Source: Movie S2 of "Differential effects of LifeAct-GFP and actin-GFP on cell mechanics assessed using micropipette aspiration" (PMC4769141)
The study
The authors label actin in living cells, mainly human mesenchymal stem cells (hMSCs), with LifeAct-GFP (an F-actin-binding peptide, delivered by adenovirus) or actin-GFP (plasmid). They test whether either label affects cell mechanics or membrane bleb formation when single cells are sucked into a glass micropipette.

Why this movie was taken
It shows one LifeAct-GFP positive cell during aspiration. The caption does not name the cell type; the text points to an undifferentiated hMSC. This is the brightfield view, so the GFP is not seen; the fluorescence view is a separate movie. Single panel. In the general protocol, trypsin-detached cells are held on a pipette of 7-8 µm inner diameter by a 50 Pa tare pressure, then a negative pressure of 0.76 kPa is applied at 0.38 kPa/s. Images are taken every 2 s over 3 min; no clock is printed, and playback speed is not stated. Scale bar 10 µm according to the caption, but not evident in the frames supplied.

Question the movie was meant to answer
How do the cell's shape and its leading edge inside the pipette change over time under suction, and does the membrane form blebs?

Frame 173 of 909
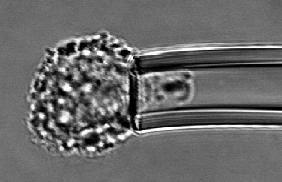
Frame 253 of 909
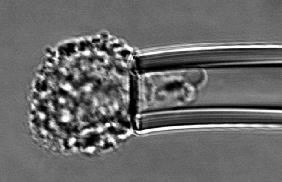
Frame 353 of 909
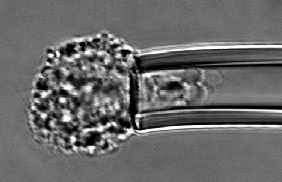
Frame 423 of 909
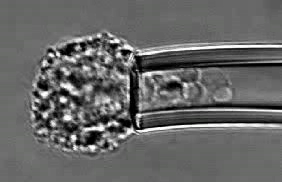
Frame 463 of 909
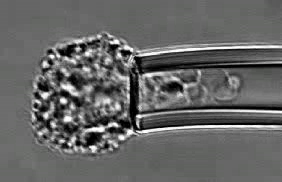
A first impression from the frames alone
Successive blebs alternate from one side of the bore to the other at roughly 10-15 s intervals. Seen: after the first cap stalls, the front yields at the corner by one wall (corner bleb, about frames 183-208), then on the opposite side (259-285), then back on the first side (faint dome, 337-363). The round bleb by the opposite wall follows (about 389-441), then a new ring back on the first side (463). The order is nearly strictly side to side and the spacing fairly even, about 50-80 frames or 10-15 s. The notes list these blebs one by one but do not name the alternation or rhythm. Known from the notes: actin lines these blebs within about 8-19 s. Inference: each new bleb stiffens as its cortex forms, so the next failure falls on the side that is still weak, and cortex assembly time may set the rhythm. In three dimensions the sequence could be a spiral around the bore. Five events in one cell could alternate by chance, and later yielding does not keep strictly to the pattern.

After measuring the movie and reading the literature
Successive blebs switch sides no more than chance
When a stem cell is sucked into a glass tube its front advances by small one-sided membrane bubbles, and although their order looks alternating by eye, an automatic count in three cells found no more side-switching than chance would give.

An aspirated stem cell advances in steps: its front holds, part of it yields as a clear bleb, the bleb gains an actin lining, and the front yields again. The claim tested is that these failures alternate between the two walls with a rhythm set by cortex assembly.

The test the claim most needs came out against it. I took peaks of total new area in the LifeAct movies without regard to side, then read the side. Switching did not exceed chance in any of three cells: at best 6 of 8 in S5 (P=0.15), 5 of 7 in S3, the same cell as this movie (P=0.23), and 3 of 4 in S4 (P=0.31). The test has few events, splits some blebs and sees dim ones late, so it does not exclude a modest tendency.

The blebs themselves are real. Each image is held for ten file frames, so five frames are one second. Brightfield shows an upper bleb near 179, a centre-lower one from 239, an upper faint dome from 343, a lower one from 399 and an upper-middle ring from 449; LifeAct shows the same early upper-then-lower blebs. The first reader omitted a faint same-side contour at 303-309. With it, four of five transitions switch (P=0.19). Intervals are 8-14 s in this single run of six events, which gives way to a long plateau.

Movie S5 looks alternating by eye, six of eight, and pooling with this movie gives ten of thirteen (one-sided P=0.046). But that scoring was unblinded and merges same-side growth. Its growth autocorrelation dips at 8 s, against a null that is too lenient; S3 shows no such dip at 8-10 s. S4 advances mostly by near full-width caps, and the single-bleb cells in S1 and S6 cannot test side choice.

The mechanism is untested. The yielding rim was dimmer in 15 of 19 steps, but many already held the new bleb and cleaner onsets differ little; one bleb broke from an older, actin-bright cap. A lagging-side rule also fails as a simple account. A spiral cannot be judged from one plane.

The source paper reports successive blebbing with cortex renewal, and no side or interval in its text or Figs 1-4. The nearest paper, PMC4255193, describes the same behaviour, mentions three-dimensional blebbing and models repeated failure in one dimension. What stands is known multi-blebbing with part-width blebs about ten seconds apart in one run; the alternation is not established.

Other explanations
1. Real side-switching tendency (the neighbouring unyielded part fails next). For: the by-eye counts and mmc5 swing above. Against: side-blind counts; the 303-309 event; upper, side-wall upper, upper in a row in mmc5; mmc3 autocorrelation 0.07 to 0.11 at 8-10 s, with only a dip of -0.29 at 22 s. About 30%.

2. Cortex maturation picks the side or sets the clock (the reader's idea). For: yielding rim dimmer in 15 of 19 scored steps. Against: many steps already contain the dim new bleb; cleaner onsets differ little or reverse (mmc5 site v rest: 33 v 39, 59 v 67, 37 v 48, 50 v 44, 60 v 65); the lower bleb at 239-269 breaks from an older actin-bright cap. No actin perturbation exists here, so untested. About 10%, inside rival 1.

3. Leap-frog geometry: the lagging part advances. Against as a simple rule: the site was behind the rest in few first-onset steps (behind: mmc3 269, 194.5 v 201.6; not behind: mmc5 153, 208.8 v 208.5; 177, 219.8 v 215.8). About 15%, also inside rival 1.

4. Spiral in three dimensions: single plane, untestable. About 5%.

5. Artefact of jitter or compression: rejected for the main blebs, seen in brightfield and LifeAct; late mmc3 and faint domes are affected. Under 5%.

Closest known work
Nearest: PMC4255193 (same group, 2014; passages opened). Same: aspirated hMSCs at the same pressure, multi-blebbing, cortex re-formation; it notes some three-dimensional blebbing but treats it as unidirectional, and models each new bleb as nucleating from the surface of the old one. Differs: no lateral order or interval in the passages read. It cites Brugues et al. 2010, which I did not open.

PMC4769141 (source, opened in full): successive blebs, no sides or intervals.

PMC5532237 (passages opened): bleb sites chosen by contour, favouring concave regions, in Dictyostelium; no pipette and no alternation in the passages read.

PMC4769095 (passages opened): bleb rate and cortex re-formation in aspirated chondrocytes.

PMC5010735, PMC4632591: abstracts in search only; different phenomena.

Left as new: only the intervals (about 8-14 s in one run) and the part-width, side-shifting geometry; alternation itself is not established.

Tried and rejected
Brightfield band tracking alone: fails on faint domes. mmc5 sampled every 10 frames: its images change every 8, redone. Run-based event lists: alternate by construction, not counted. Run-flip autocorrelation p-values: too lenient. By-eye pooled 10 of 13: not upheld by the side-blind count. Rim brightness: inconclusive. General periodicity: rejected; mmc5 by-eye intervals 6-14 s (mean 9.0, CV 0.39), and the main movie stalls for about 50 s. Tests that could not be run: angle around the bore, actin perturbation, more cells.

